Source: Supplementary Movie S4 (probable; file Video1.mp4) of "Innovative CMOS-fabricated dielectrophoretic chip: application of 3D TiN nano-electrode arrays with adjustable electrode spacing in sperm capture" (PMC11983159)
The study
The authors put diluted Landrace boar semen on a chip of nano-electrodes and apply an alternating voltage, producing a non-uniform electric field (dielectrophoresis, DEP). They vary voltage, frequency and electrode spacing and count sperm.

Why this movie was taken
To view sperm behaviour with a chosen pair of inner (Central, C) and outer (Window, W) electrodes. The opening card reads: sperm in DEP buffer, W7+C7, movable space 3.8 µm, 3 MHz, 9 Vpp, playback 2X. Other combinations may follow; check for further cards. Optical microscope view of the chip; no stain is mentioned. The regular dots belong to the chip, whose control units are 7 × 7 blocks of roughly 10 µm squares; red dashed lines, a red arrow and the label "On" (presumably field on) are added. A 10 µm scale label is printed; no clock is seen in the frames supplied.

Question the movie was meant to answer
How do sperm move over the electrodes when the field is applied, and does this depend on the electrode combination?

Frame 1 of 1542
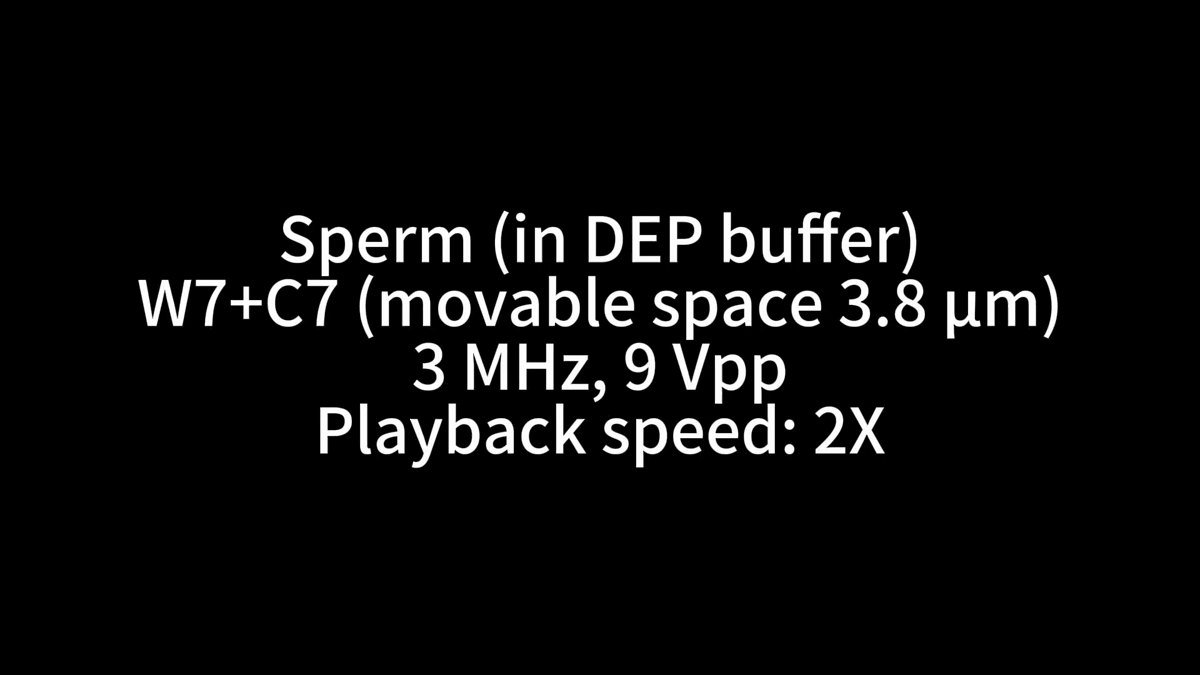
The system is boar sperm suspended in DEP buffer above a chip of nano-electrodes, where each cell's own swimming can compete with an electrical pull. A boar sperm has a flat, paddle-shaped head; unstained heads measure about 7.6 by 3.8 µm, and stained ones up to about 9 by 5 µm [PMC6433247]. It is packed with condensed chromatin and capped by the acrosome. Behind it come a midpiece wrapped in mitochondria and a long flagellum, in which ATP-driven dynein motors slide microtubules to make the propulsive beat.

In other cells, an intact plasma membrane acts as an insulator at low frequency, but at megahertz frequencies the field couples through it to the conductive interior. If the buffer is less conductive than that interior, the cell polarises more than its surroundings and is drawn toward strong field at electrode edges (positive DEP). The card's 3 MHz and 9 Vpp probably aim for this regime: on an earlier TiN nano-electrode chip the same setting gave the highest boar sperm capture reported, about 39% [PMC11473421]. The test is whether that force can hold or steer sperm against flagellar thrust, and whether the W7+C7 spacing matters. Its 3.8 µm movable space is close to a head's width.

Only the opening card is shown, so no sperm are visible yet, and their motility, viability and response to the field remain unknown. Later motion will appear twice as fast as life.

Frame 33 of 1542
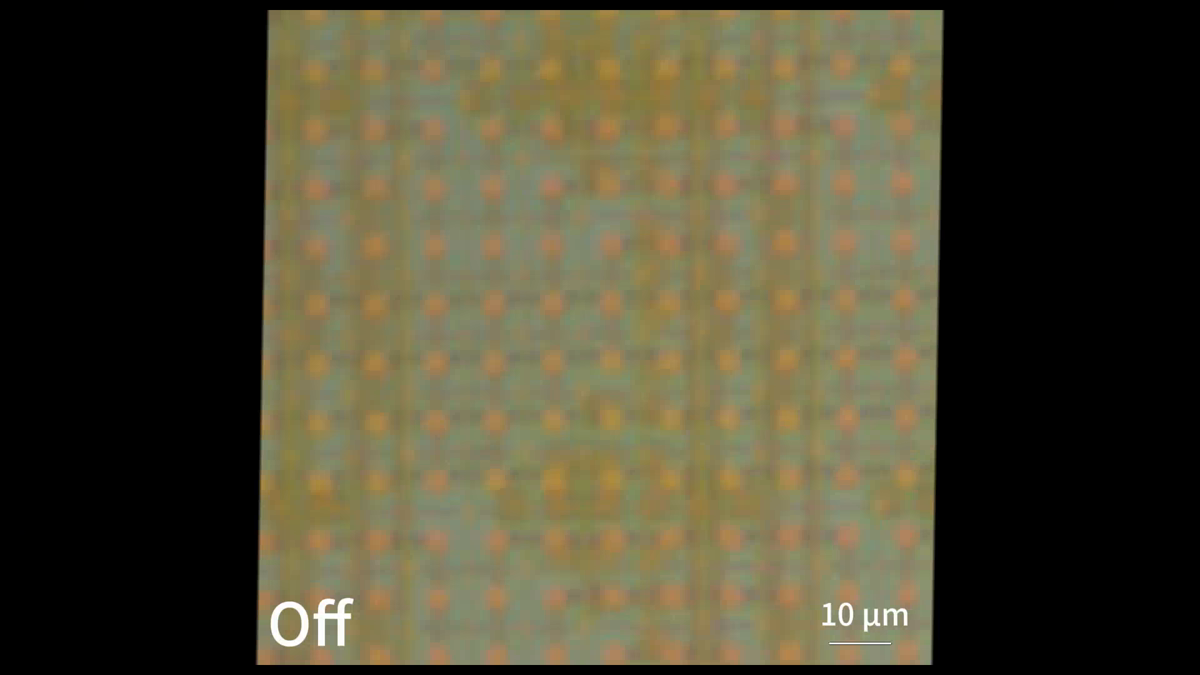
With the field labelled "Off", any sperm here would be subject only to their own flagellar thrust, settling and fluid drift, so this is the baseline for judging the later pull.

No sperm can be confidently identified over the electrodes yet. By the printed scale, neighbouring dots sit roughly 9-10 µm apart, so a boar sperm head lying flat would nearly span one gap. The tail, well under a micrometre thick along most of its length, could easily be lost against the chip at this resolution. The broad darker patches line up with the chip's layout and look like wiring rather than cells.

The diluted semen may have left this patch empty for now, or cells may be swimming above the focal plane, where they could blur away. A single still view of the chip says nothing yet about motility, and the absence of visible cells does not show that they avoid the surface.

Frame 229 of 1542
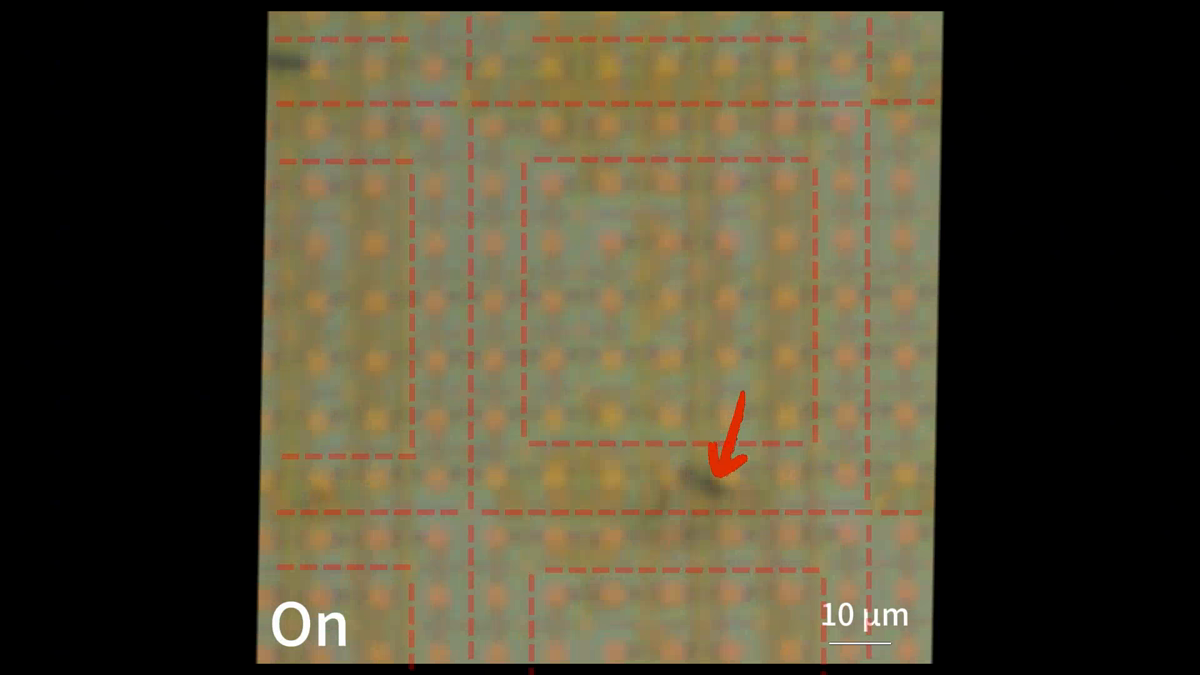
A sperm swims into the lane beside the central unit and then lingers there, turning constantly, without being pinned. It is already in view with the field off, wandering over about 12 by 14 µm near the edge of the view, with its head pointing a different way almost every few frames. It then swims inward by about 20 µm around the moment the label changes to "On", and as far again afterwards, so its approach began before the field and cannot be credited to it.

With the field on it keeps shifting by roughly 6 µm between samples three frames apart, much as before, yet stays near the arrow, straddling the outer dashed line. The same body fades and darkens repeatedly, probably because its flat head rolls or changes depth as the flagellum drives it. Positive DEP could be holding it in the lane, but its similar wandering with the field off means that tight circling explains the lingering equally well.

Other sperm move freely nearby. Two bodies come in from below, and one passes within about a head's length of the arrowed cell by the current frame, making the fainter streak beside it. Another has appeared at the margin of the view. No tail is resolved, so beating itself remains unseen.

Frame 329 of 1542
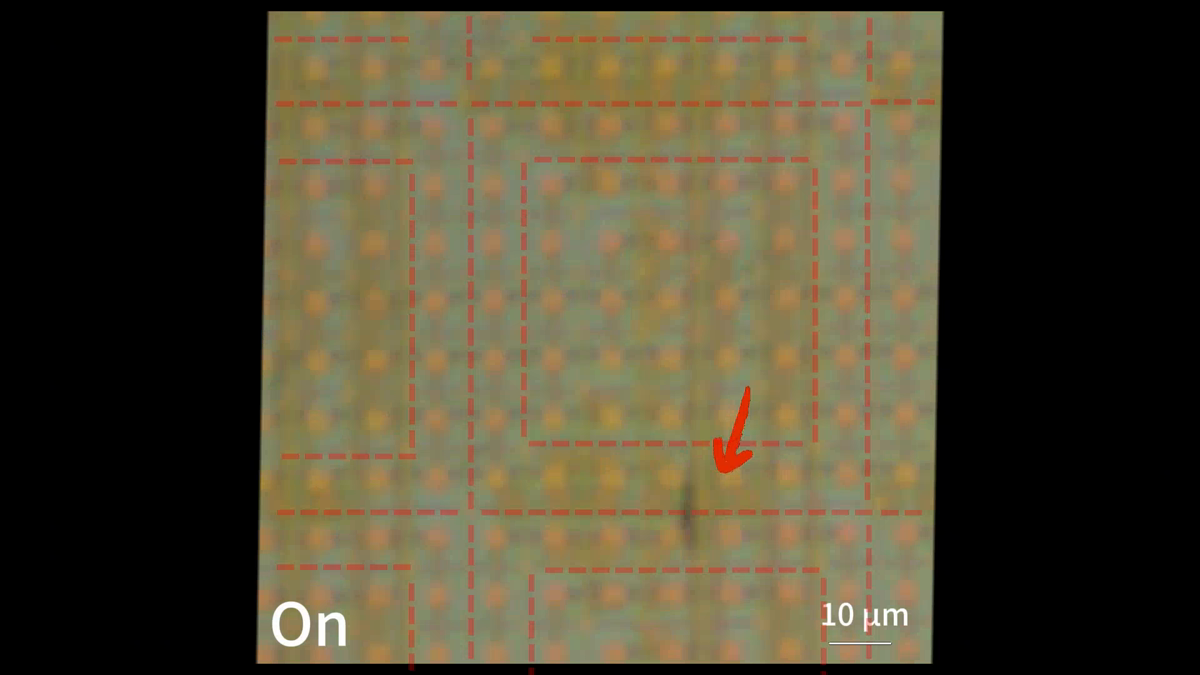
The arrowed sperm probably remains the same cell and stays local but never still. Since settling in the lane it has kept within about 17 by 16 µm, between the edge of the inner square and a little beyond the outer dashed line, while its head swings through many orientations. It alternates between a compact oval, a curved smudge and a sharp streak of about 10-12 µm, as a flat head would when rolling, with the midpiece perhaps adding length. Flagellar beating probably drives this, although the field could also turn an elongated cell.

Its range over short stretches is no smaller than it was before the field came on, so this looks as much like tight circling as like electrical confinement. The passing sperm came close enough that the two could have exchanged places, which leaves a small doubt about identity.

The field clearly does not stop every cell. That neighbour leaves past the side of the unit. The cell at the margin moves about 20 µm down it, and another faint sperm swims from outside the unit across both dashed outlines and over the central electrodes, covering roughly 55 µm in 30 frames. The inner square encloses 5 × 5 dots, so the lane includes one ring of dots and is wider than the 3.8 µm on the card; the drawn outlines may not be the exact electrode edges.

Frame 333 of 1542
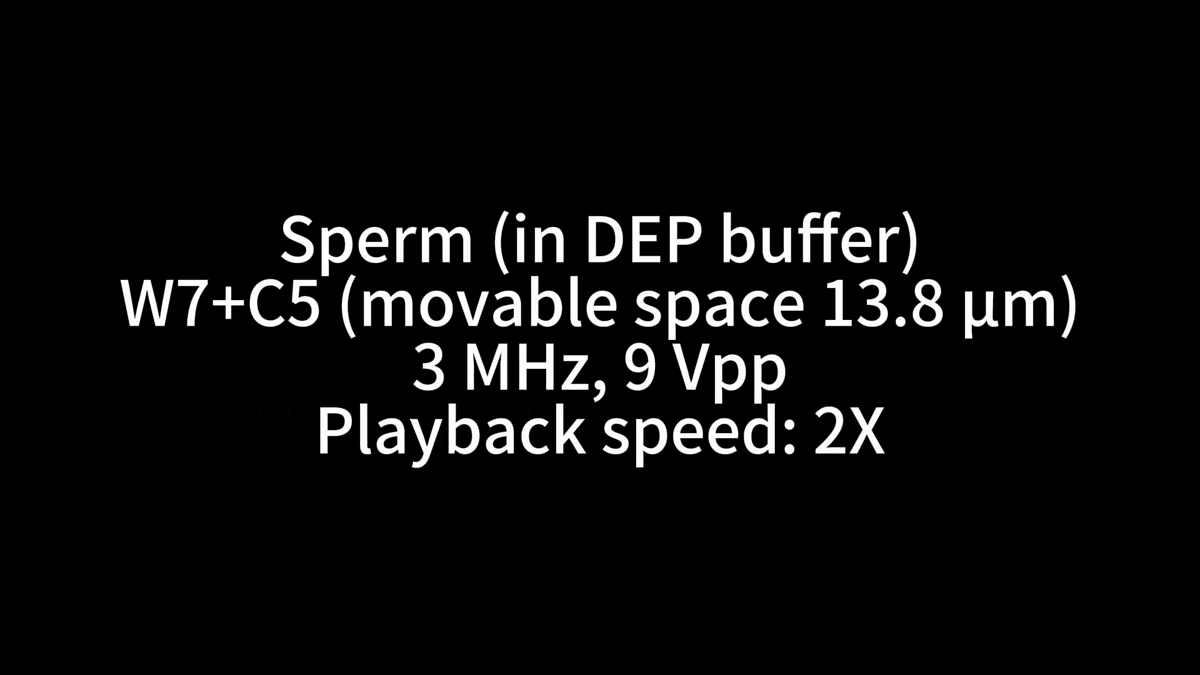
The experiment now gives sperm a wider space between the active electrodes: the new card changes W7+C7 to W7+C5, and the movable space from 3.8 to 13.8 µm. No cells are shown, so this is a change of condition, not a response.

With frequency and buffer kept the same, each head should polarise much as before. At an unchanged 9 Vpp, though, the average field across a gap 3.6 times wider should be weaker, and the pull should weaken more steeply because it depends on the gradient of the field squared. A head 8-9 µm long could now fit within the gap, so flagellar thrust would probably have more freedom between the edges.

The 10 µm increase matches one ring of dots. Since the first segment's inner square left the outermost ring of dots outside it, C7 probably names that outer ring, and C5 the next ring in. The arrowed sperm was still moving when the first segment ended, and its release was never seen.

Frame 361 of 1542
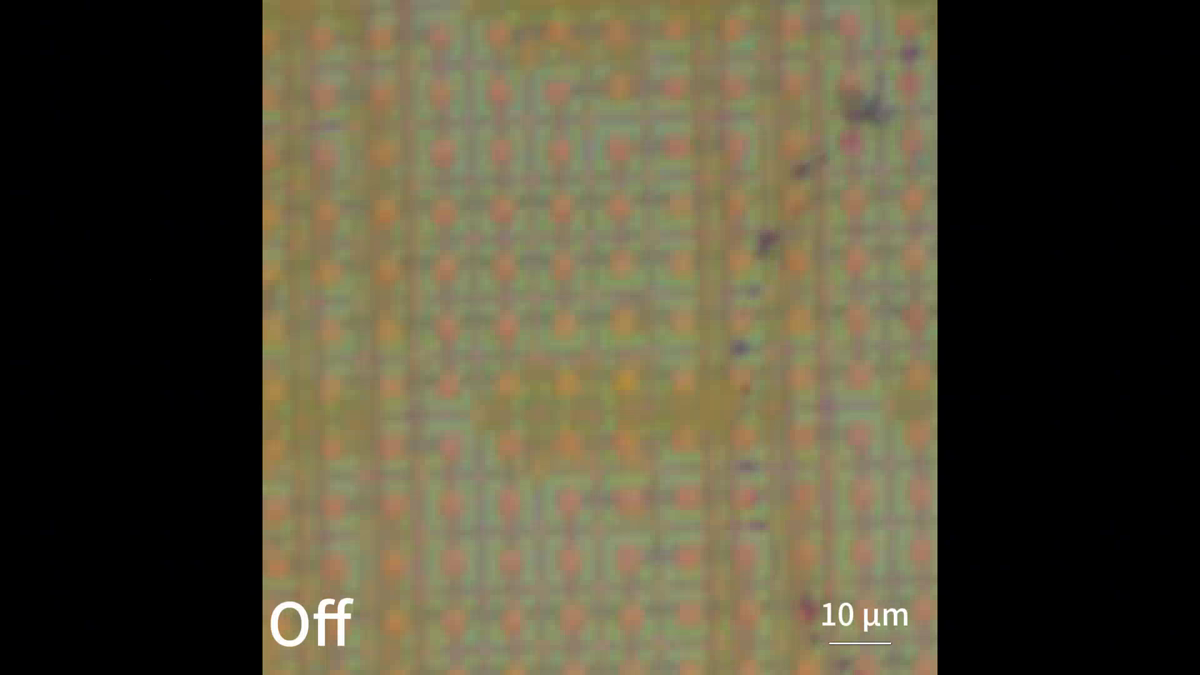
With the field labelled "Off" in the W7+C5 segment, any sperm here are again moved only by flagellar thrust, settling and fluid drift, so this is the baseline for the wider gap. The best candidates are a few irregular dark bodies in a loose diagonal beside the central unit. The largest, about 8 by 6 µm with uneven projections, is near the size of a boar sperm head but could be two overlapping cells or debris. The others, a streak about 5 µm long and a compact spot of 3-4 µm, are small for a whole head lying flat, so they would have to be tilted or partly out of focus.

The smaller spots below them mostly repeat at the dot spacing and are probably chip features. Only one image of this segment is available, so motility is untested. With no field applied, the diagonal cannot be credited to present DEP, though cells stuck from an earlier run are possible.

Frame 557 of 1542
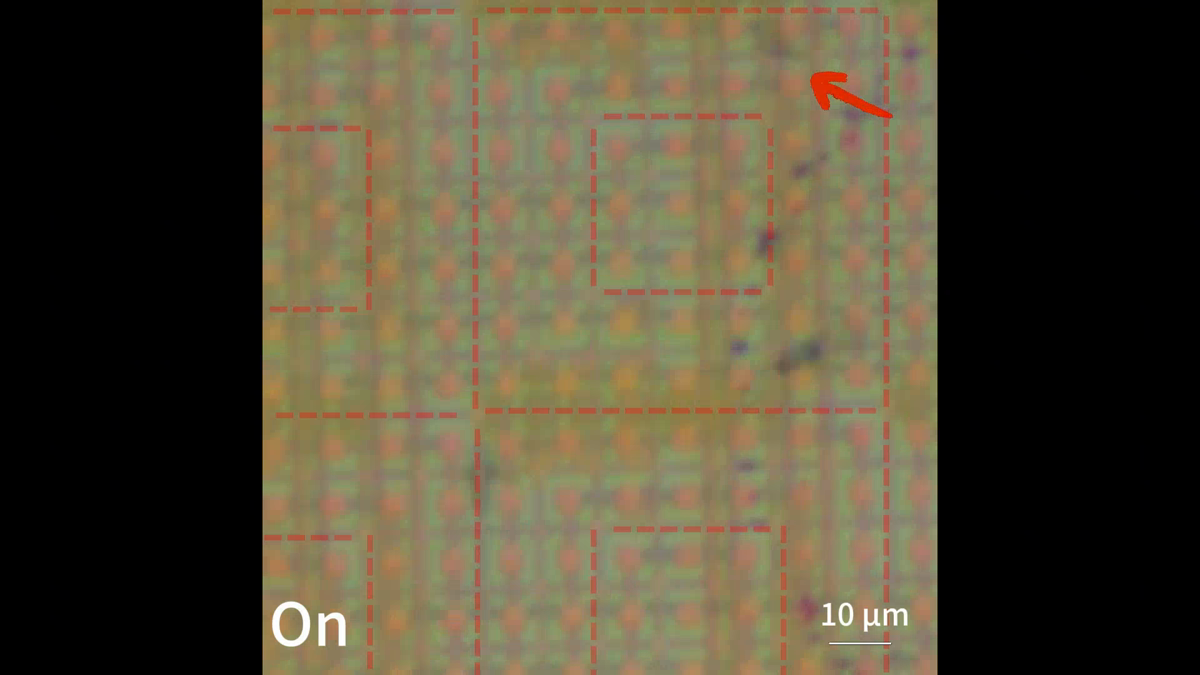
With the field now on, the arrowed sperm stays in the lane above the inner square but keeps moving. It was at the outer edge of this lane before switch-on, then came in as the field was turned on. It has since wandered over about 17 by 15 µm in steps of roughly 5 µm, without crossing the inner square or sticking to either edge. Its shape alternates between a smudge and a thin 10-11 µm streak, as a rolling or tilting head would. Flagellar thrust probably drives this; weak DEP may bound it, but circling near the surface would look similar.

A second sperm shows that the outlines are not barriers. A large blurred body comes in past the fixed marks while the field is off, drifts beside the central unit, passes below the inner square after switch-on and sharpens there into an 8 µm, two-lobed shape. It can be followed throughout, and its path shows no abrupt turn or halt when the field comes on. A third, sharp body moves between the units below.

The streak and compact spots in the diagonal never move, so they are stuck cells, debris or chip marks. The inner outline has shrunk from 5 × 5 to 3 × 3 dots, widening the gap by about 10 µm per side as the card says, so it probably does track the central electrode.

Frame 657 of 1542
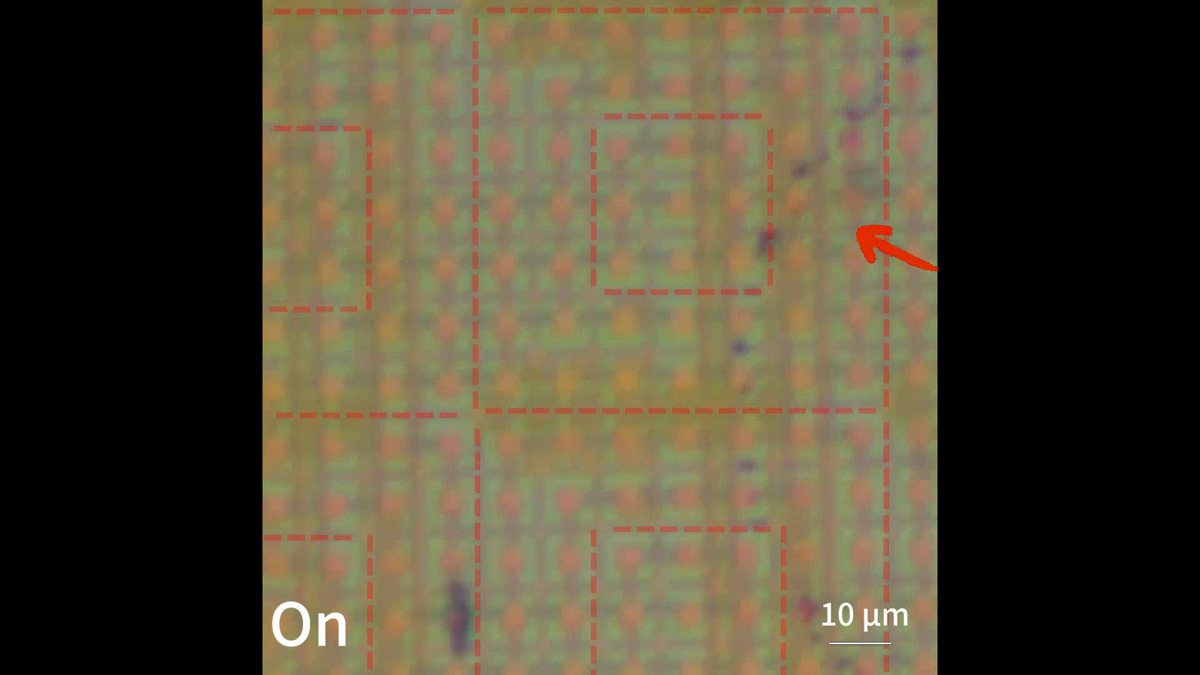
The arrowed sperm works its way along the lane around the central unit, turning the corner and starting down the side without being caught. It wanders near the corner, where it overlaps a fixed mark, then moves about 16 µm down the side to the outer outline. There it settles into a patch roughly 9 by 7 µm, alternating between a sharp 8-11 µm streak and a blur, which suggests a head rolling and changing depth. It never enters the inner square. Flagellar thrust inside a weak trap would fit, and so would a cell circling as it slides along the surface.

Confinement is not general. The sperm that had passed below the inner square can be followed across the outer line and about 15 µm beyond it, with the field on, and it is sharp and in focus in several views there. This crossing is therefore not simply a cell high above the electrodes. A third sperm roams along the boundary between neighbouring units, leaves the view, returns, and now lies sharply lengthwise there.

So the field lets some in-focus cells cross an outline while the arrowed one follows the lane, a difference that could reflect individual swimming style as much as DEP.

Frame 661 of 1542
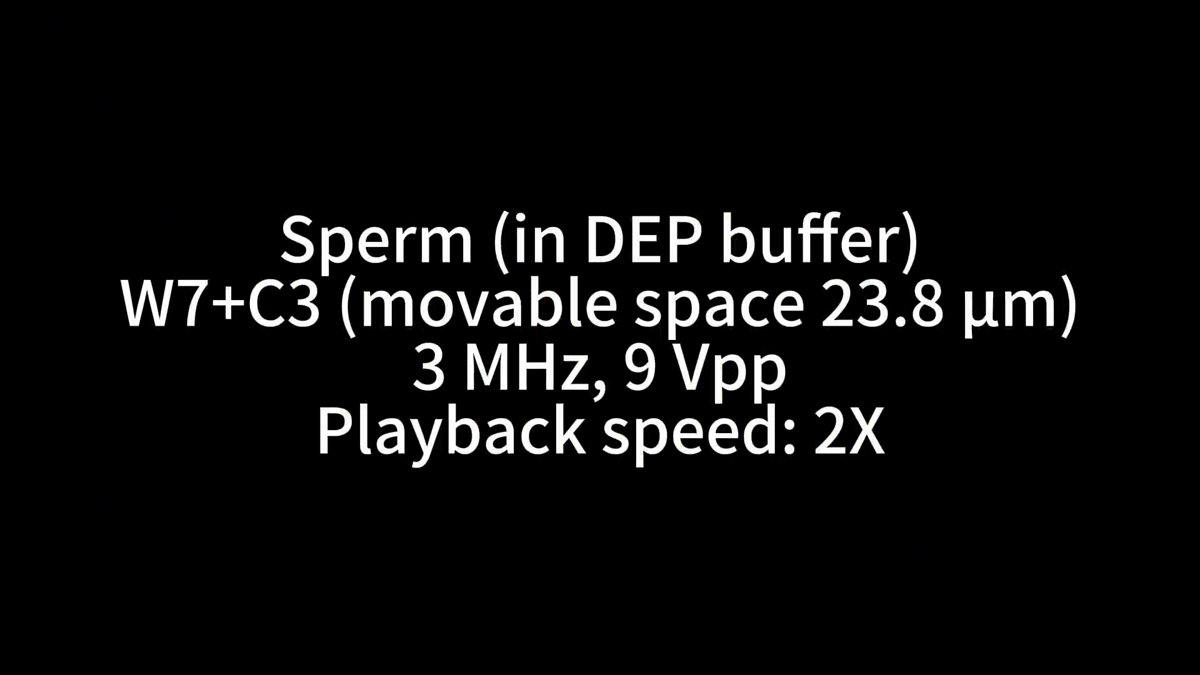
The experiment widens the space between active electrodes again, from 13.8 to 23.8 µm (W7+C3), at the same 3 MHz and 9 Vpp. No cells are shown, so this is a new condition rather than a response. The W7+C5 segment ended with the arrowed sperm still a blur inside the outer outline, neither pinned nor seen released.

Each head should polarise as before, but the average field across the gap should fall to roughly 60%. If DEP scales roughly as voltage squared over gap cubed, the pull in mid-gap would drop to about a fifth, though it could stay strong close to an edge. A boar sperm, about 50 µm long with its tail, could swim more freely there, and capture would probably depend on straying near an edge.

If the inner outline tracks the central electrode, it should shrink from 3 × 3 dots to one. Different cells may be followed in each segment, so individual vigour could be mistaken for an effect of spacing.

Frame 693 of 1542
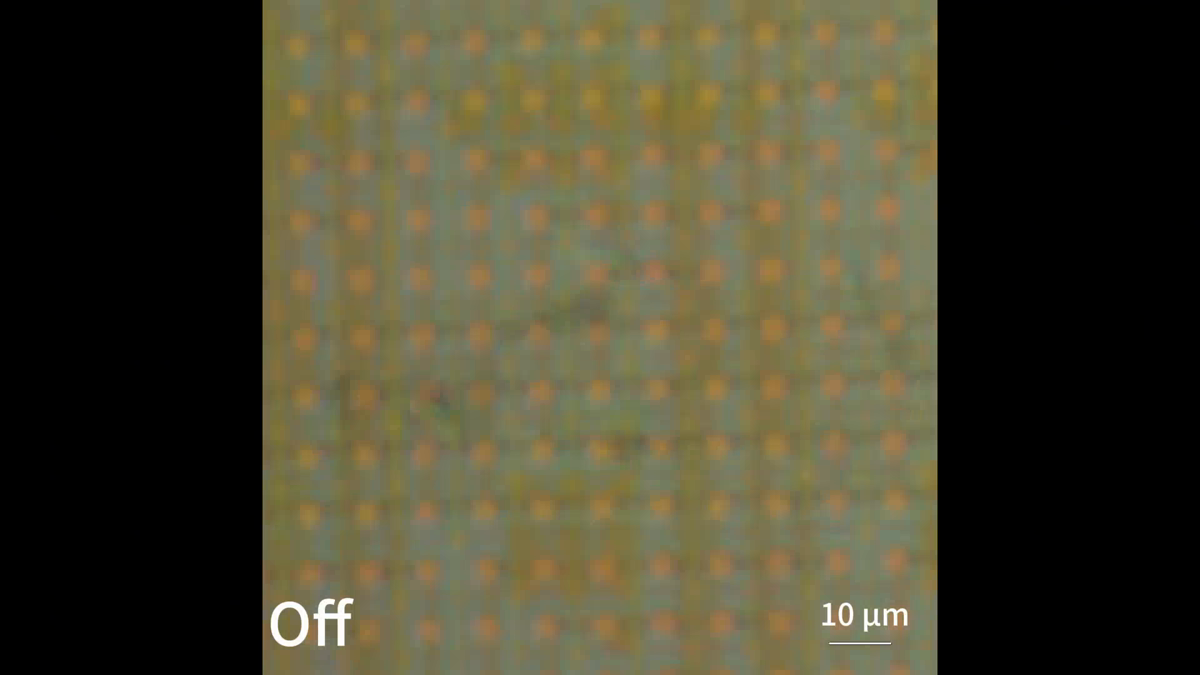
With the field off in the widest gap so far, the sperm are again without DEP pull, so anything here reflects their own thrust, settling or fluid drift. The best candidate is a soft, oblique dark streak near the middle of the view, roughly 10-12 µm long. A boar sperm head lying flat is 8-9 µm long, so this could be a head with some midpiece, blurred because it sits above the focal plane, or a cell that moved during the exposure.

A smaller irregular body lies about 25-30 µm away, and a short dark patch lies against a chip line below the streak. Either could be a tilted head, but stuck debris or chip marks are just as plausible, as with the fixed spots in the previous segment.

This single view cannot show swimming, and no tail is resolved. The electrode outlines are not drawn yet, so whether the streak starts inside the gap, and whether the inner outline shrinks as predicted, remains open.

